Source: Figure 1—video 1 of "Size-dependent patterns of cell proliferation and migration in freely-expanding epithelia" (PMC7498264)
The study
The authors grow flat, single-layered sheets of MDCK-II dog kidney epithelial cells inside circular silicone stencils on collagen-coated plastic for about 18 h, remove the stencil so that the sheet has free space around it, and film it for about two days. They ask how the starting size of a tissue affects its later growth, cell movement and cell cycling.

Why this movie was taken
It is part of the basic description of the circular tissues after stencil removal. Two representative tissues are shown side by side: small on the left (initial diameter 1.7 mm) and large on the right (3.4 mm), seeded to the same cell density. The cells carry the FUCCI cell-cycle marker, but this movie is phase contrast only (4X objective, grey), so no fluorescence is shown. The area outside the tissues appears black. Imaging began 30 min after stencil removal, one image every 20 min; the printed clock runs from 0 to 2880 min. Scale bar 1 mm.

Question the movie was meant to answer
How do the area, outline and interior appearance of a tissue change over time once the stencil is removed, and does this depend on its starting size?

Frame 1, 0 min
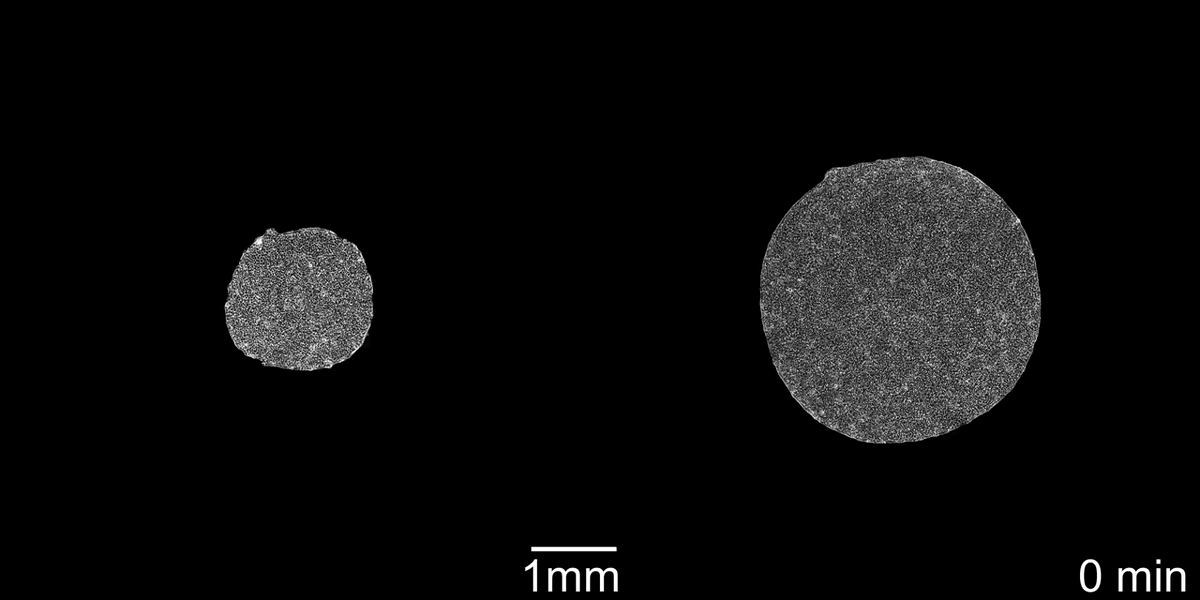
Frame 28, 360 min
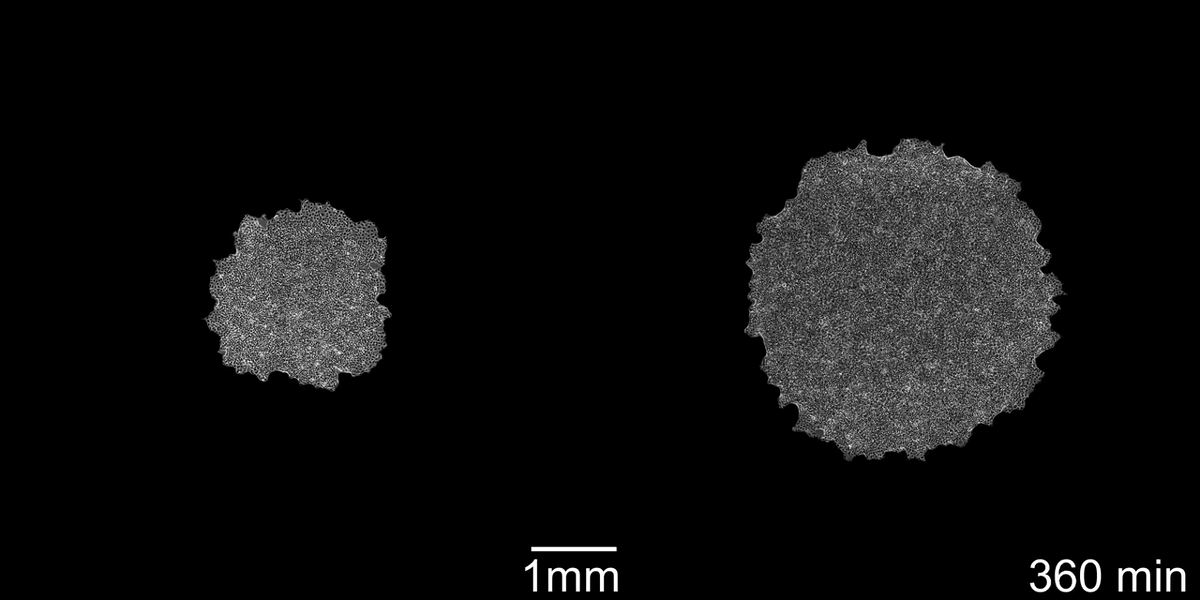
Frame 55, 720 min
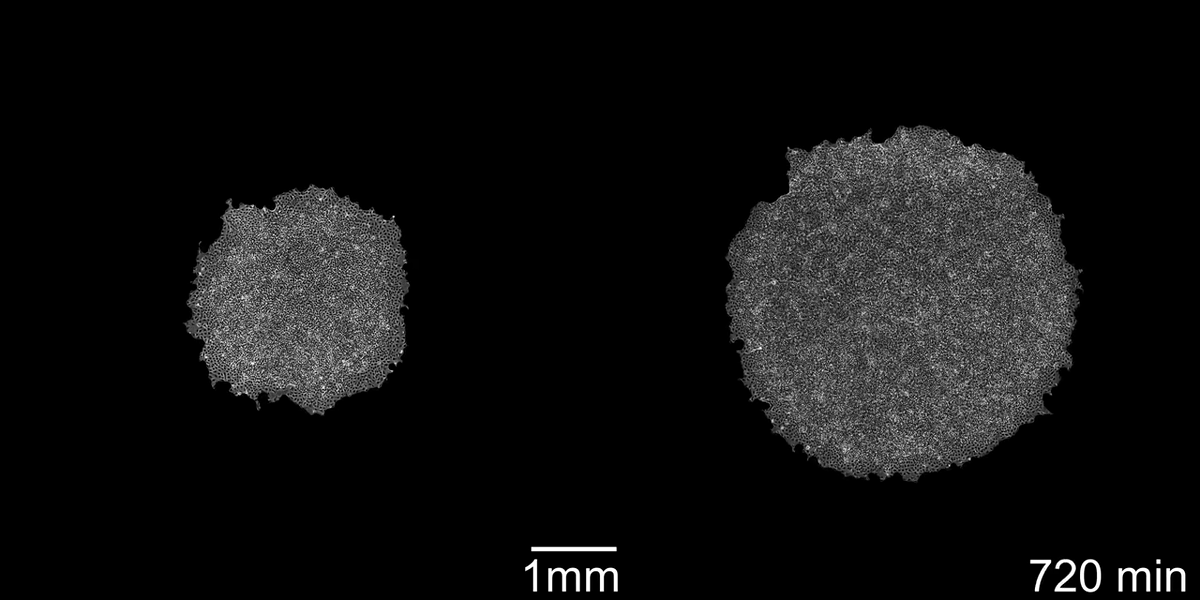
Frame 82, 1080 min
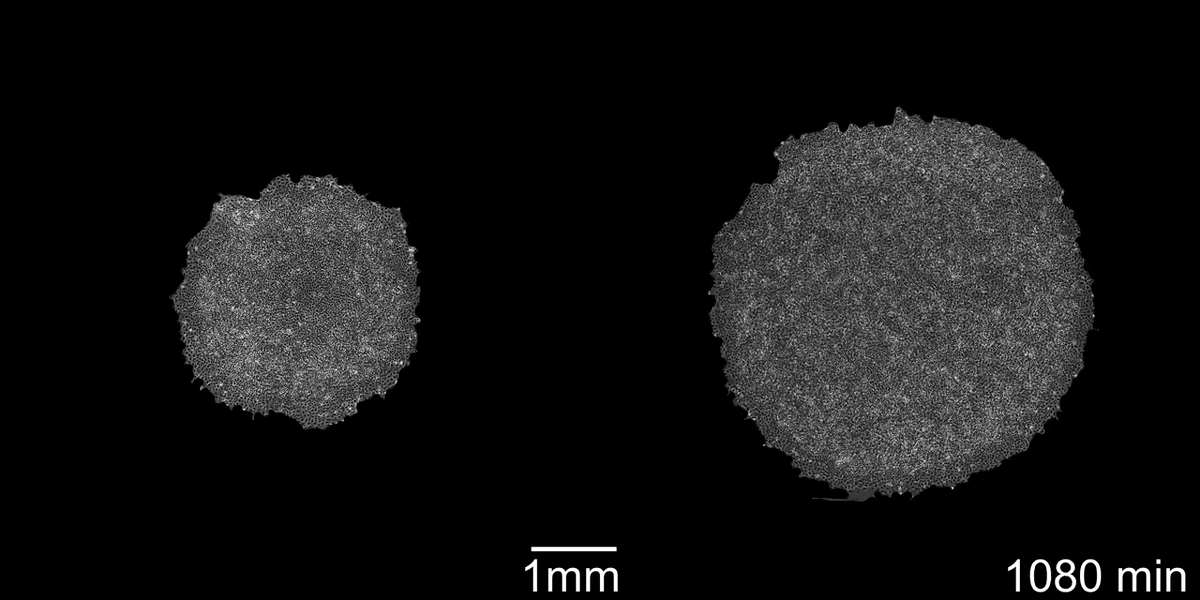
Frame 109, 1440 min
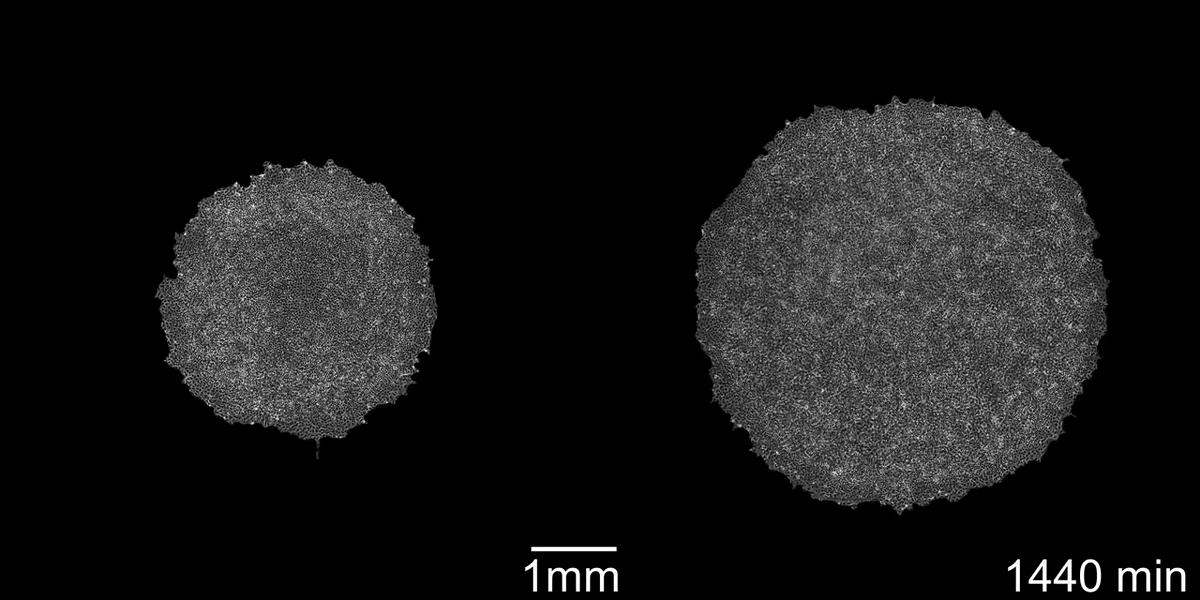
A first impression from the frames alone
Fronts advance almost equally although the interiors reach opposite states. Seen: each radius grows about 1.4 mm in 48 h, so the small tissue reaches about 7 times and the large about 3.4 times its starting area, even though one core swirls and the other stops. Inference: a boundary zone of roughly half to one millimetre sets front speed, and perimeter per area then sets relative growth. The interior would be a passenger for advance once the edge zone is established.

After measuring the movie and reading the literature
Cell-sheet edges advance equally whatever the core does
A small and a large disc of kidney cells pushed their edges outward by the same distance in two days although the centre of one swirled and the centre of the other stopped, which is the main finding the source paper already reports with replicates.

The decisive experiment, removing or freezing the core, was not done in these movies or in the passages read. What follows is observational and rests on one small and one large tissue.

The observation holds in both. With duplicate frames removed, the radii grew by 1465 and 1451 µm in 48 h, and areas rose 6.95- and 3.41-fold. From 16 h both fronts averaged 29 µm/h. They were unequal at 0-3 h (34 vs 19) and at 16-24 h (26 vs 30), differences that cancel and cannot be assigned to size with one tissue each.

The interiors do diverge, for part of the movie. The small core rotates at about 21 µm/h from 22 to 32 h and slows to 5 by 46 h; the large core falls below 2 by 26 h and to 0.2. In the outer 0.6 mm, outward flow is similar in the two from 26 h; deeper in, the small tissue still flows outward faster at 26 h.

I then asked whether front speed follows core speed. In the large tissue it does not from 16 h (r = -0.04), though including the early overshoot gives +0.46. In the small tissue the relation is negative (r = -0.71): the front quickened as the swirl died. That speaks against a core that drives the front, but not for complete independence. The windows overlap and both series drift; averaged curves for every group in the paper show the same slow rise, so a shared time trend is likelier than drag.

Replication in the movies is weak: two of two independent circles agree at about 26-31 µm/h, only after correcting scale bars, and two supposed repeats are the same tissues. Both ellipses show slow tips.

The best explanation is that the outer zone sets front speed for millimetre-scale MDCK circles, with relative growth following perimeter over area (0.85). A strictly passive core is likely but untested (0.55).

The source paper says all this. It plots area ratio, edge speed and ellipse fits, the curvature exception, matching outer velocity profiles with diverging cores, vortices and radial displacement undisturbed by the vortex, and argues that antithetical interiors leave no trace at the boundary. An earlier stencil study also found slow convex edges.

Verdict: the reader correctly recovered the paper's central result. Nothing new is left except the untested causal experiment and a weak hint that the swirl may slow the front.

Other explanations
1. Chance cancellation in one pair. FOR: unequal speeds at 0-3 h and 16-24 h; only 1 tissue per size here. AGAINST: Fig 1D, 16 tissues per size in five experiments, curves overlap. 0.03.
2. Division or pressure from the interior pushes the front. FOR: cell number rises 9.2x and 5.5x. AGAINST: near-arrested dense core and swirling sparse core give the same front. The division block was not run in the passages read. 0.1 as main driver; division within the rim may still supply cells.
3. The swirl slows the small front. FOR: r = -0.71 and a slower front at 14-28 h than at 40-46 h. AGAINST: overlapping trended windows; the large front also dips at 24-30 h while its core barely moves; Fig 1D shows the same slow rise in all groups; Fig 3-supp 1, one representative small tissue, shows no break in radial displacement across the vortex. 0.07.
4. Current size or curvature sets speed. At matched radius small 30.5, large 34.3 µm/h, confounded by the overshoot. True only at small radius of curvature.
5. Artefact (threshold, drift, duplicates, scale). Excluded for the main movie; below 0.01.

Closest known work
PMC7498264 (source; read in part, all figures viewed): same tissues, same observation, same interpretation, with replicates; what is left is only the proposed perturbation. Nearest other paper, PMC4831833 (Kollimada 2016, passages read): MCF7 and MDCK released from circle, square and cross stencils; sharp convex regions advance more slowly. Same curvature exception; differs in comparing shapes rather than circle sizes. PMC5990758 (2018, passages read): MDCK strips with mitomycin C migrate for long times, cell velocity falling with density; supports migration without division but has no size comparison. PMC13494834 (2026, passages read): colonies of different starting density converge to one final size; varies density and confinement stress. PMC6110746 (2018, not opened, abstract only): followers behind the margin mechanically select leaders. Left as new: nothing in the observation or the mechanism.

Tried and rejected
Counting Figure 3-video 1 and Figure 5-video 1 as replicates: rejected, same tissues (positive control 0.90, negative 0.23). Printed scale bars in other movies: rejected as cropped or inconsistent (Figure 3-video 1 gives 2447 µm where the main movie gives 1586 µm for the same tissue at 22 h). Matched-radius comparison as a memory test: confounded by the overshoot. Early lead of the small tissue as a size effect: not in Fig 1D averages. Core-front correlation as proof of independence: rejected, because it is near zero only in the large tissue from 12 h on and strongly negative in the small one. Searches found no core-isolation study among the hits, which is not exhaustive.

